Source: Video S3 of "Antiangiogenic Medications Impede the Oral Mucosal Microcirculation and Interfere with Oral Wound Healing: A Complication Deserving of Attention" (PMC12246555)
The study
The authors use a hand-held vital microscope to film small blood vessels under the tongue in people with medication-related osteonecrosis of the jaw (MRONJ), and follow wound healing after jaw surgery. Patients took antiresorptive medication alone (ARM, 15 patients) or together with antiangiogenic medication (ARM+AGM, 15 patients).

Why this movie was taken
Each drug group was split at its own median value of a microcirculation measure (such as vessel density or flow index) into "high" and "low" subgroups, and this movie gives one representative recording of each. Four labelled panels: ARM High (top left), ARM Low (top right), ARM+AGM High (bottom left), ARM+AGM Low (bottom right). No dye is used: in sidestream dark-field imaging, light of about 530 nm is absorbed by haemoglobin, so red blood cells appear dark on a greyish background. The probe touches the mucosa of the floor of the mouth. Original recordings lasted at least 4 s; no clock or scale bar is shown.

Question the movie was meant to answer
How do the vessels and the movement of blood in them compare among the four subgroups?

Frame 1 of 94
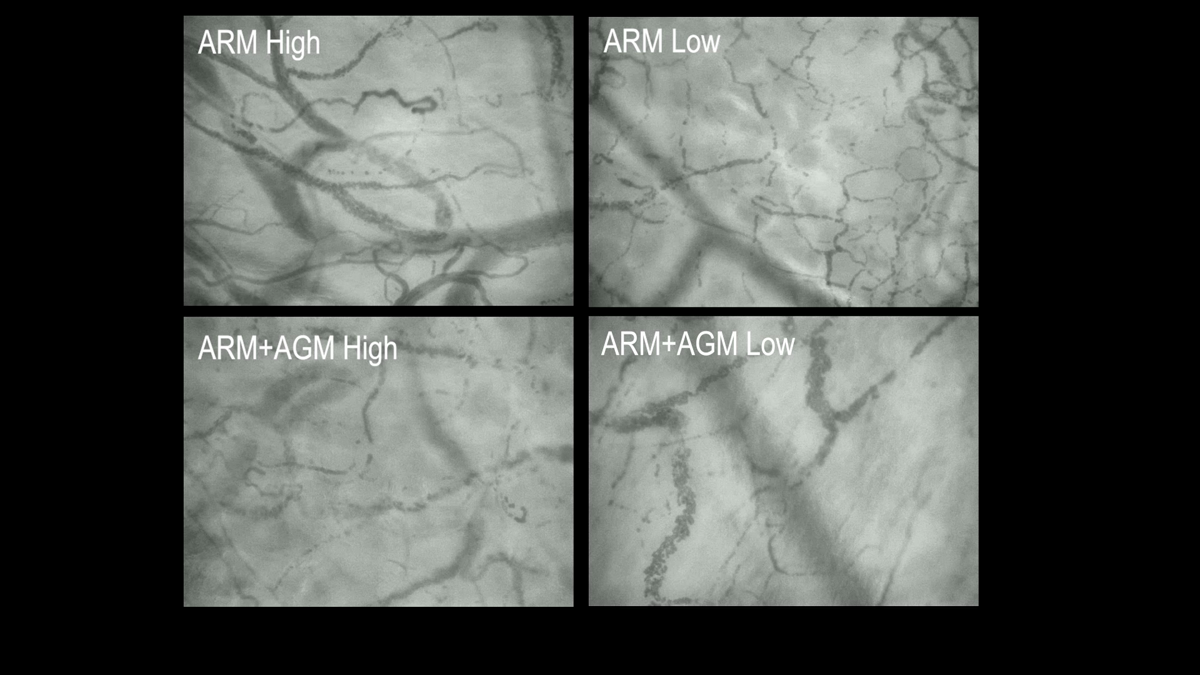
The sublingual mucosa is fed by arterioles that branch into capillaries, often one red cell wide, where oxygen leaves the blood; venules then collect it. Haemoglobin supplies all the contrast, so the vessel wall and plasma stay unseen, and a capillary empty of red cells would look absent. In other tissues, VEGF signalling helps keep capillaries alive and its blockade can thin them out, so the comparison asks whether adding antiangiogenic drugs goes with fewer perfused vessels or slower flow. "High" and "low" are relative to each drug group's own median.

In ARM High, red cells fill many overlapping venules and looping small vessels in mostly unbroken columns, although one capillary carries a row of separate cells. ARM Low keeps a fine capillary mesh, but its columns are broken by gaps, probably plasma or low red-cell filling. ARM+AGM High holds fewer, shorter, interrupted segments. In ARM+AGM Low, capillaries are sparse and wide venules contain distinctly grainy red cells, perhaps because they move slowly enough not to blur during the exposure, or because they are aggregating. Wide, hazy vessels probably lie deeper, out of focus. One frame shows filling, not flow, so speed and stasis remain to be tested.

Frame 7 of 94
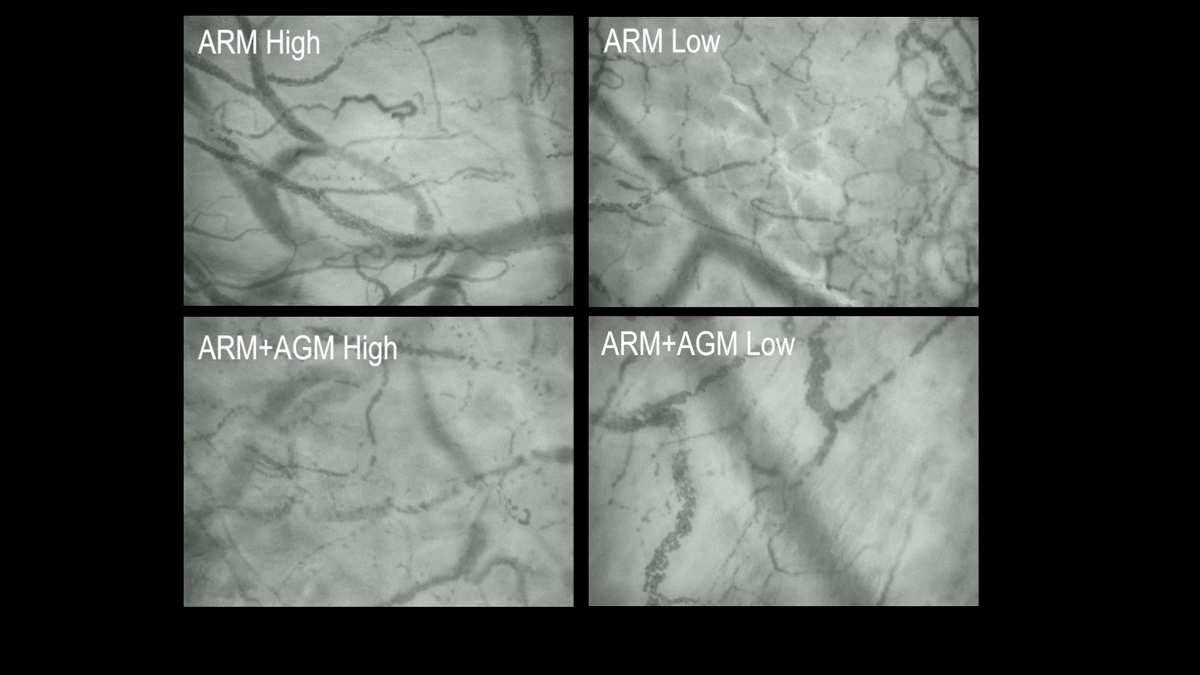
Red cells travel through the same vessels at very different paces, and no vessel clearly opens or closes. In ARM High, a side branch takes in a plasma gap at its far end, and the gap starts toward the junction with a larger venule; the other venules stay packed. The whole field also drifts with the tissue or probe.

In ARM+AGM High, a dense red-cell train leaves a coiled capillary, rounds a hairpin and starts along the oblique limb beyond, so several of the short segments there are one moving bolus. A nearby curved capillary holds a dense column that hardly moves.

In ARM Low, the fine polygonal mesh becomes fainter while the other capillaries stay sharp, so a local focus or contact change is likelier than capillary loss. In ARM+AGM Low, the long venule's clumps creep toward its upper junction, roughly a quarter of a capillary width per frame, keeping their arrangement. The forked venule's grain does not measurably move. Slow flow, perhaps with aggregation, fits both.

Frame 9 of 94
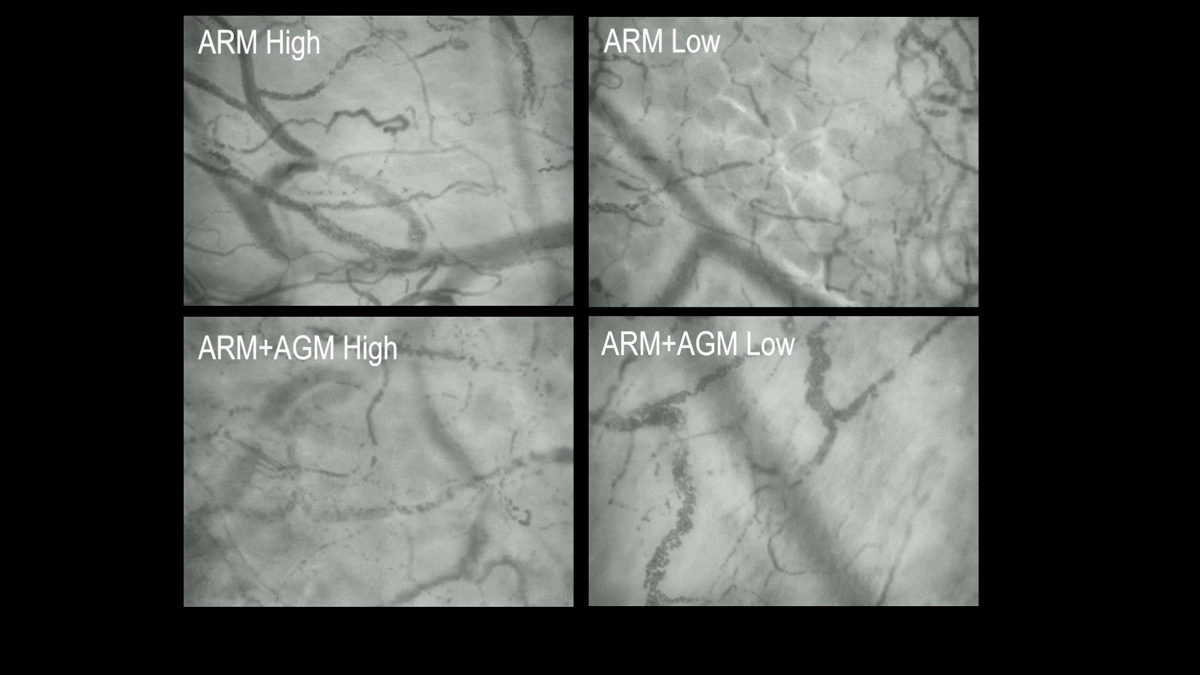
Red cells move fastest in ARM+AGM High, where the head of the dense train climbs the oblique limb toward its junction with another small vessel. In the segmented vessel, a plasma gap becomes less distinct as its column looks more continuous. Close by, a small hooked cluster and the dense curved column stay where they were, so neighbouring paths differ sharply in speed, perhaps because red cells divide unevenly at branches.

In ARM High, the whole vascular bed shifts together, which is tissue or probe motion rather than flow. Against that moving bed, the side branch's plasma gap has come closer to the larger venule. The capillary with separate red cells remains sparsely filled, so even a "high" field includes poorly filled capillaries.

ARM Low's mesh blurs a little further while the remaining capillaries stay sharp, so its fading cannot be read as capillary loss. In ARM+AGM Low, the long venule's clumps keep their outlines and creep toward the upper junction, while the forked venule still shows no measurable movement.

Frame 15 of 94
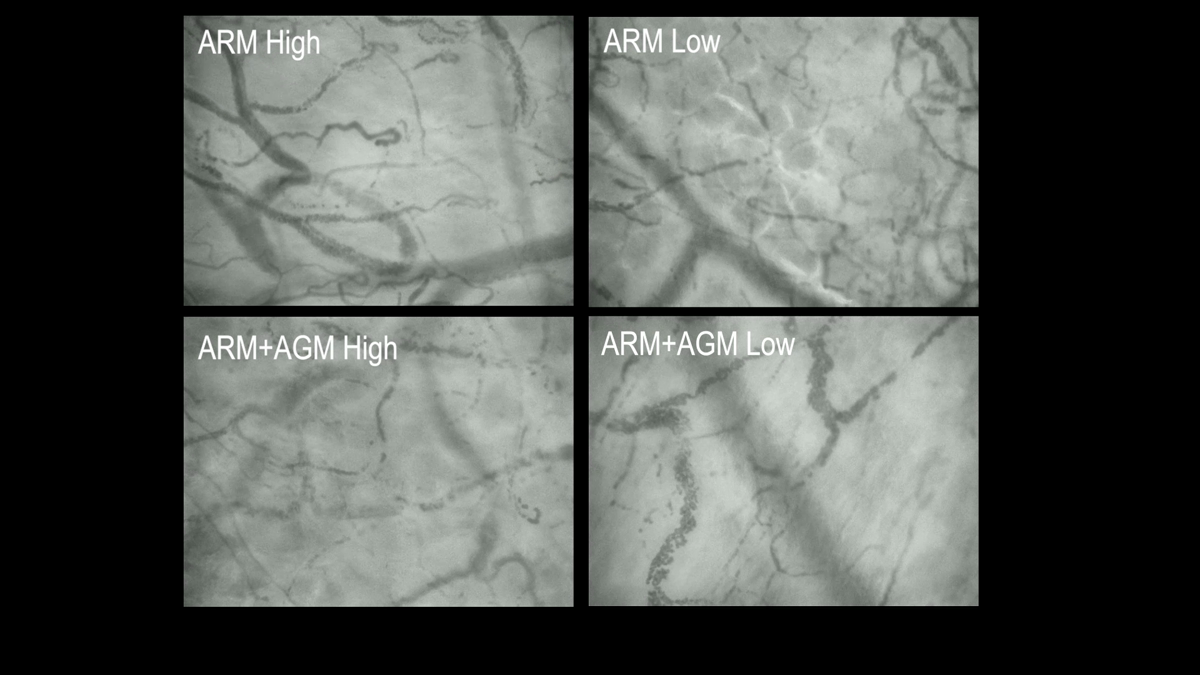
Red cells redistribute fastest in ARM+AGM High, where the dense train reaches the end of its oblique limb and turns into the vessel it joins. Scattered cells around that bend give way to a nearly continuous curved column, as the train merges with cells already moving along the joining vessel. Two streams meeting in one outlet suggest a small collecting vessel. Meanwhile the long segmented vessel pales in its middle stretch as plasma gaps advance along it, so its filling is intermittent.

In ARM High, the side branch's plasma gap moves on toward the larger venule, with a further sparse stretch entering behind it. The other venules stay full, and their grain looks smoother; faster flow could do that, but the whole field is also moving, so blur is equally likely.

ARM Low's polygonal mesh stays hazy while other capillaries remain sharp, so its continuity cannot be judged here. In ARM+AGM Low, the long venule's clumps keep creeping toward its upper junction; the forked venule does not visibly advance.

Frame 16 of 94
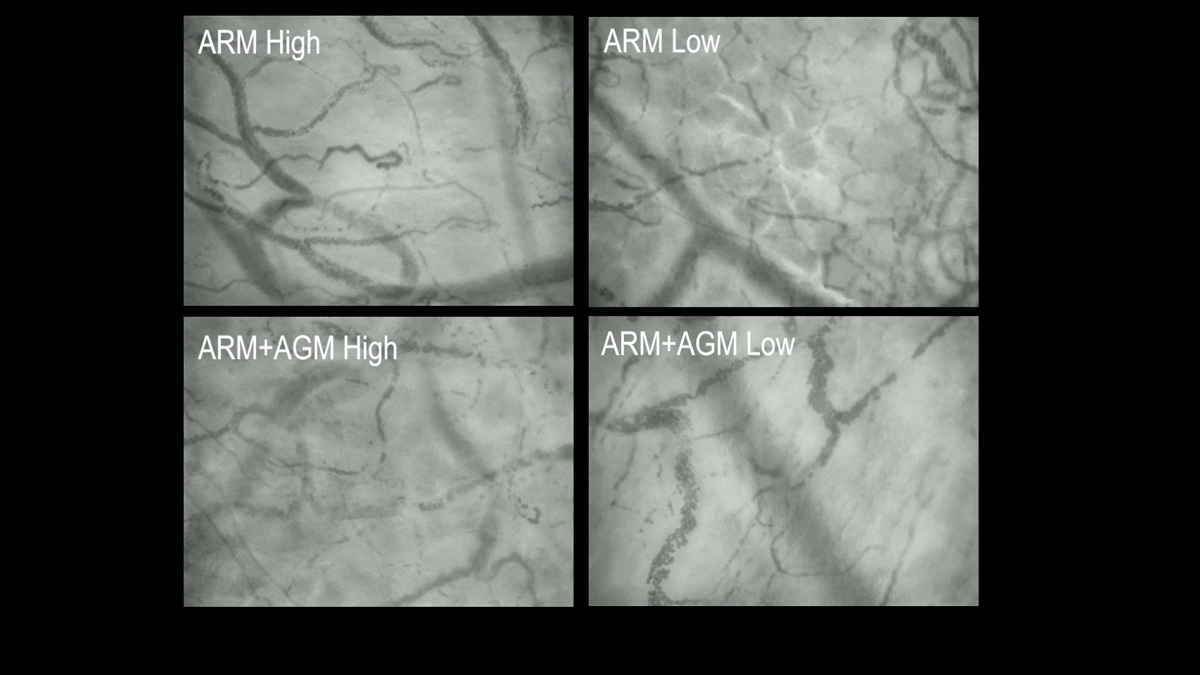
Blood continues through the same vessels, and the main news is in ARM High, where a thin arching capillary now carries a more continuous red-cell column. Its far limb, barely traceable before, can now be followed down to the capillary beside it. A neighbouring fine capillary instead shows a short gap above a small hooked segment, and the row of separate cells stays sparse. Red cells and plasma gaps are probably alternating along these paths, although a small focus change could also bring out the arch. The large displacement of this bed is tissue or probe motion, not flow.

Grain is visible again in the upper venule that looked smooth in the last note, so that smoothness was more likely motion blur than faster flow.

ARM Low and ARM+AGM High show only minor local refilling and paling. The grainy venules of ARM+AGM Low are nearly unchanged: slow flow still fits, but one step cannot establish stasis.

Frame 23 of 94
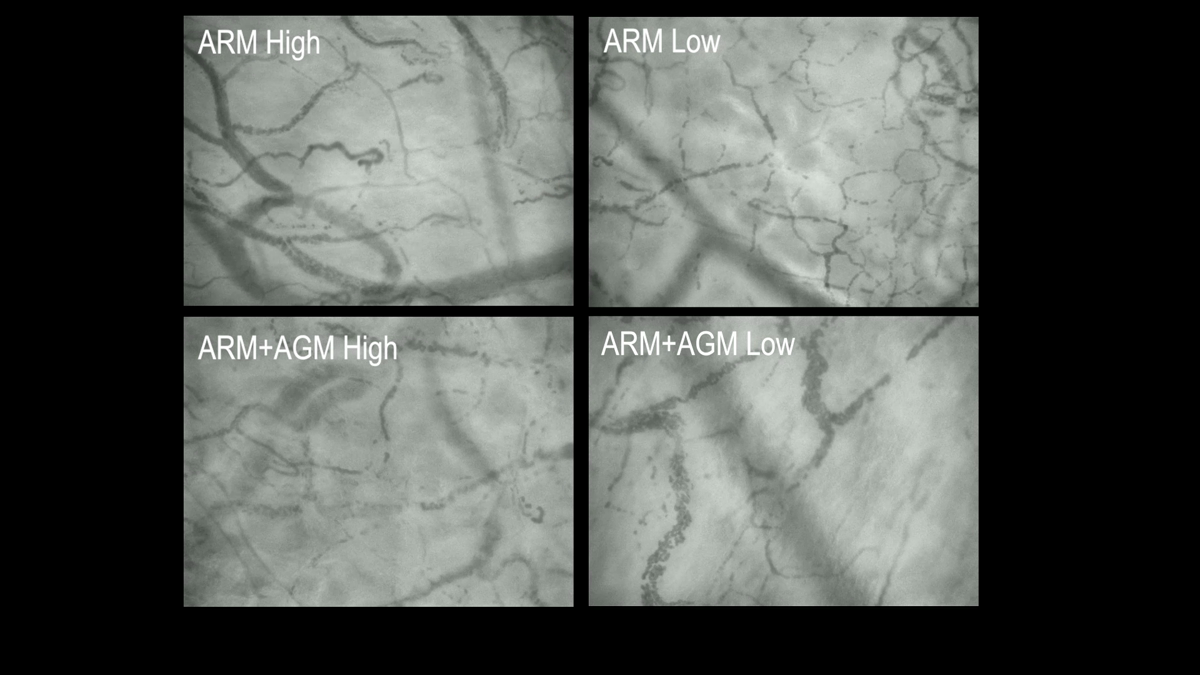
Red cells travel through ARM High's fine capillaries in trains separated by plasma. In the capillary between the arch and the branched venule, the gap that sat just above the hooked segment climbs away from the arch, and a dense column follows it. Within about three frames the gap has reached the venular end and the capillary is full again along its length. This path therefore carries moving but intermittent flow from the arch toward the venule, the direction expected if it drains into it; vessel loss or a focus change would not send a gap along one capillary while its neighbours stayed sharp. Upstream speed is high: the gap covers roughly 7% of the field width per frame.

In ARM Low, many small loops now appear as beaded red-cell rows. The mesh sharpens abruptly and broadly early in the interval as bright surface creases fade, so a focus or contact change reveals capillaries already perfused.

ARM+AGM High's path behind the earlier train looks more evenly filled. In ARM+AGM Low, the long venule's clumps creep on toward the upper junction, while the forked venule remains nearly still.

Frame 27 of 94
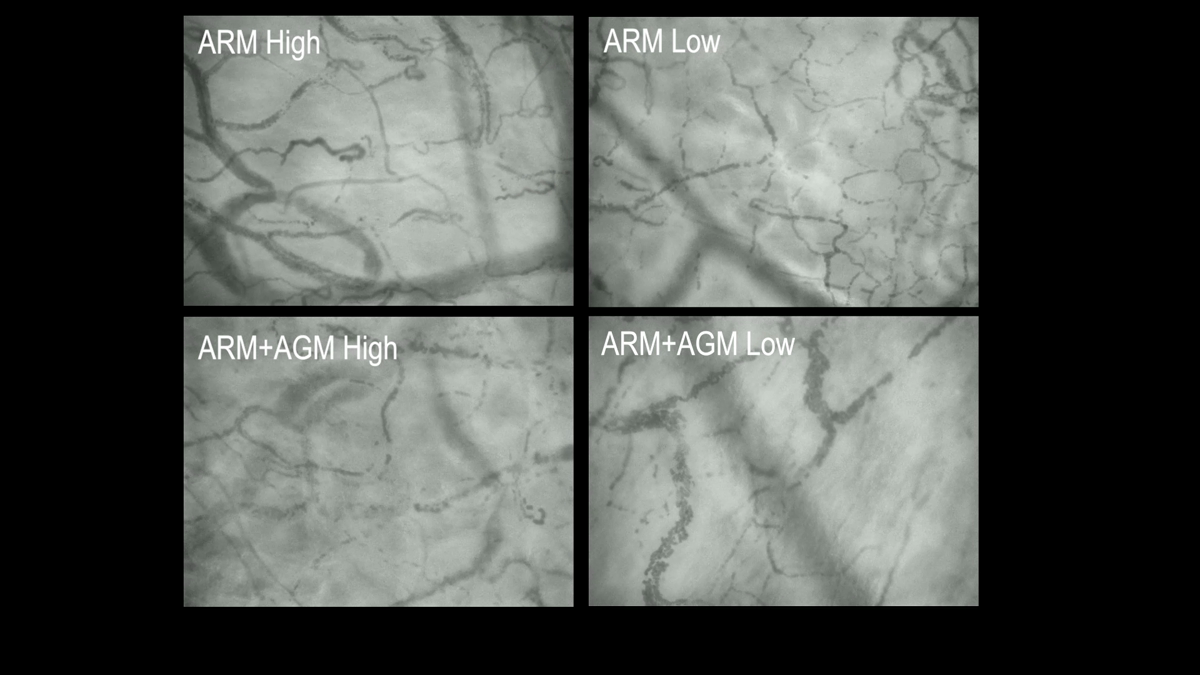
ARM High's upper side branch is again draining into the larger venule. A fresh plasma-rich gap with scattered red cells enters at the branch's far end and advances frame by frame toward the junction, with a short packed column and then a second sparse stretch behind it. The gap moves several times farther than the surrounding bed drifts, so this is transport. It is the latest of a succession of gaps travelling the same way, and it crosses the branch's far half unusually quickly, so flow here probably pulses. Small vessels joining a larger one fits venular collection, and the gaps are probably inherited from unevenly filled capillaries upstream.

Elsewhere in this bed, the capillary between arch and venule stays mostly filled, its fine looped side branch becomes traceable, and a gap opens in the far part of the lower winding vessel.

In ARM Low, the branching capillary's columns advance slowly toward and beyond its bend. ARM+AGM High shows only minor redistribution. The ARM+AGM Low clumps move much more slowly than ARM High's gaps, if the panels share playback rate and magnification: the long venule creeps toward its upper junction, while the forked one hardly moves.

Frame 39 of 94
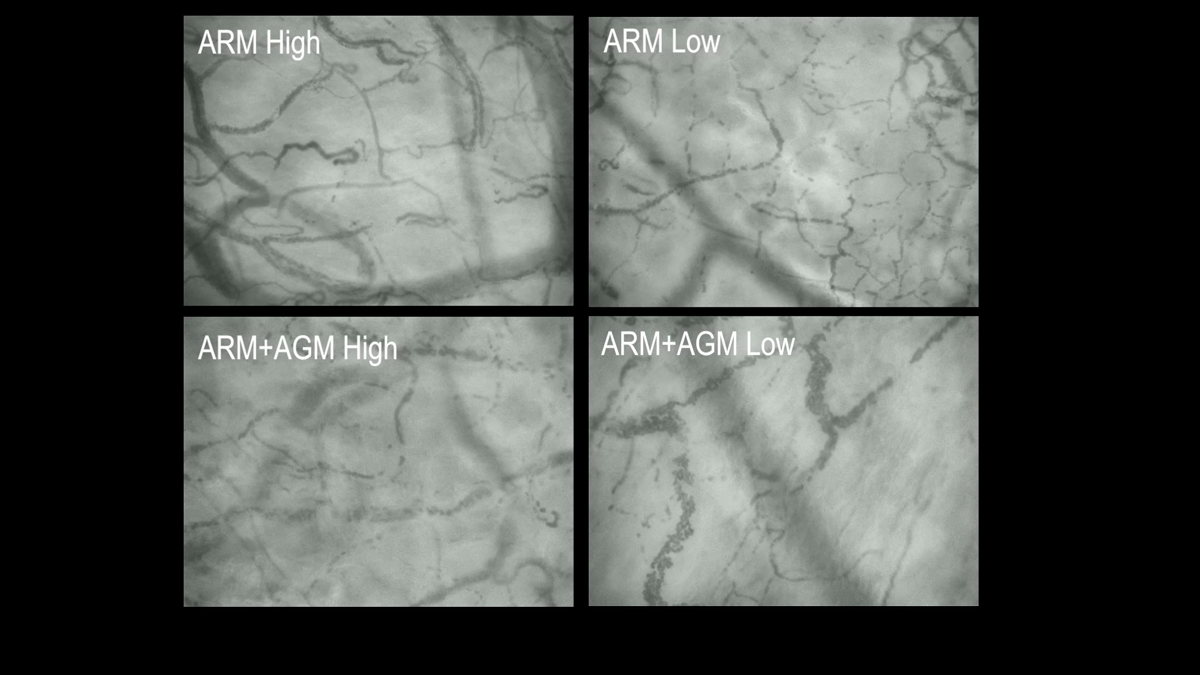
Red cells in ARM High drain through the lower winding vessel toward the grainy column at its wider end. The plasma gap that opened in the far part reaches that column within several frames, with a continuous red-cell column refilling the path behind it; a second gap then appears at the far end and starts the same way. Ordered movement of both gaps makes this vessel a tributary of the grainy column, probably venular. The upper side branch also keeps passing gaps toward its larger venule.

In ARM+AGM Low, the long grainy venule becomes sparser near its upper junction while the stretch farther down stays packed. Its clumps move toward that junction at only a few tenths of a percent of the field width per frame, so cells at the upper end are leaving faster than the column below replaces them. The forked venule's grain hardly moves, so slow flow and near-stasis lie side by side.

In ARM Low, a column advances around the bend of the branching capillary until it meets the one ahead beside the bright crease. In ARM+AGM High, a plasma gap passes along the joining vessel toward its bend.

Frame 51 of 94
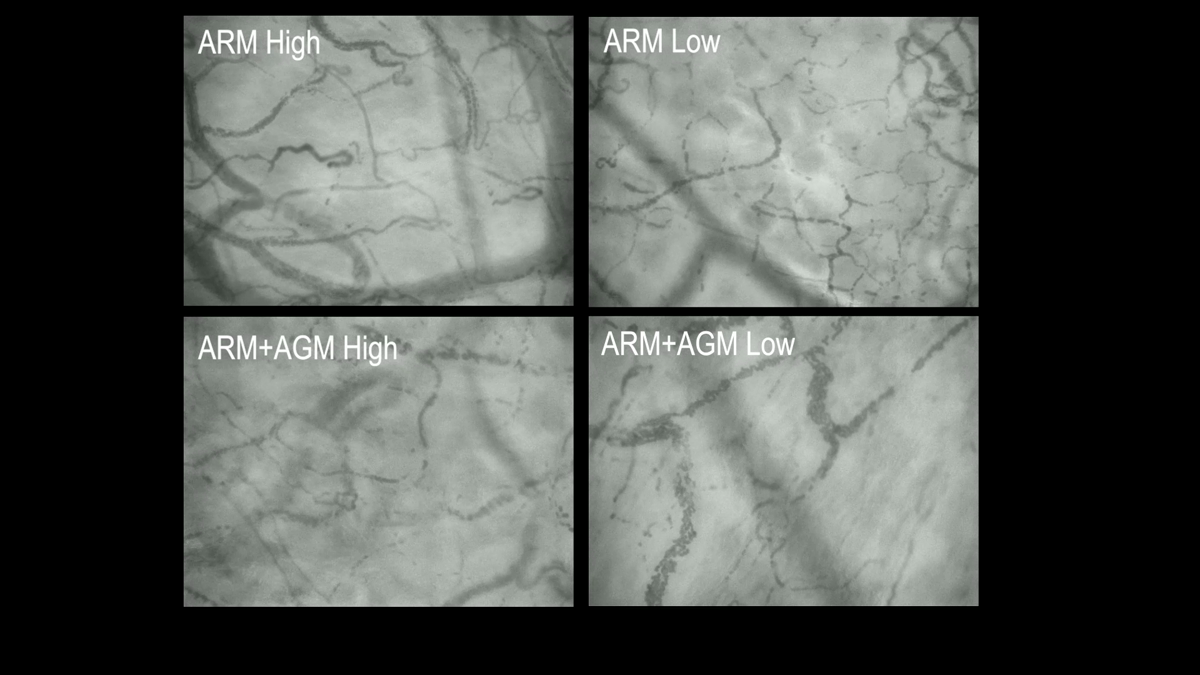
A dense red-cell train enters ARM+AGM High and traces one capillary path from end to end. It appears in an oblique capillary at the field's edge just after this interval begins, lengthens along it within a few frames, follows the wavy stretch beyond and packs into a small coil, which becomes clear only as the train arrives. The hairpin limb ahead empties of red cells meanwhile. Sharp neighbours and the stepwise order make a moving bolus far likelier than refocusing, and the coil is an existing vessel being filled rather than a newly opened one. A broad deep vessel also fades gradually, which may be focus or illumination.

In ARM High, the second gap in the winding vessel reaches the grainy column, leaving one continuous column behind it. In ARM Low, red cells at the branching capillary's bend nearly stop, while the tortuous capillary's upper part refills.

In ARM+AGM Low, sparse cells from below re-enter the long venule's thin upper stretch, so the plasma-rich interval was temporary. The coarse clumps persist; slow flow or aggregation could explain them.

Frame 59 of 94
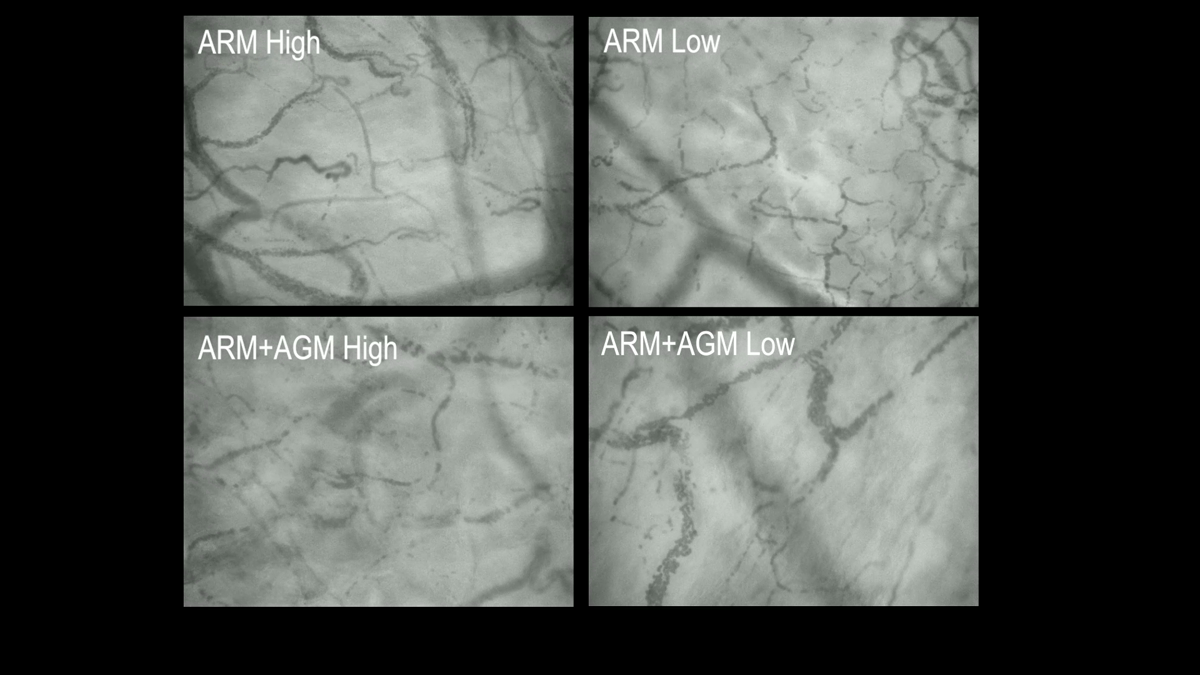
Red cells in ARM+AGM High continue through the small coil: the dense train leaves it, curls through the loop beyond and packs into the hairpin, while the coil behind becomes sparse and the oblique limb ahead is still plasma-filled. The coil therefore fades because its cells have moved on, not because the vessel closed or left focus. The train slows here compared with its arrival, probably from the resistance of tight turns. The curved capillary keeps its nearly motionless dense column with scattered cells beyond it.

Red cells thin out again near the upper junction of ARM+AGM Low's long venule, while the stretch behind stays packed with coarse clumps. The clumps still move toward the junction, but more slowly than before; the forked venule remains almost still, so the unevenness is local.

ARM Low's branching capillary stays nearly stopped at its bend while cells farther along keep moving, so the stretch between thins and beads. In ARM High, the winding small vessel and arching capillary stay continuous, although short gaps still cross the capillary that leaves the arch.

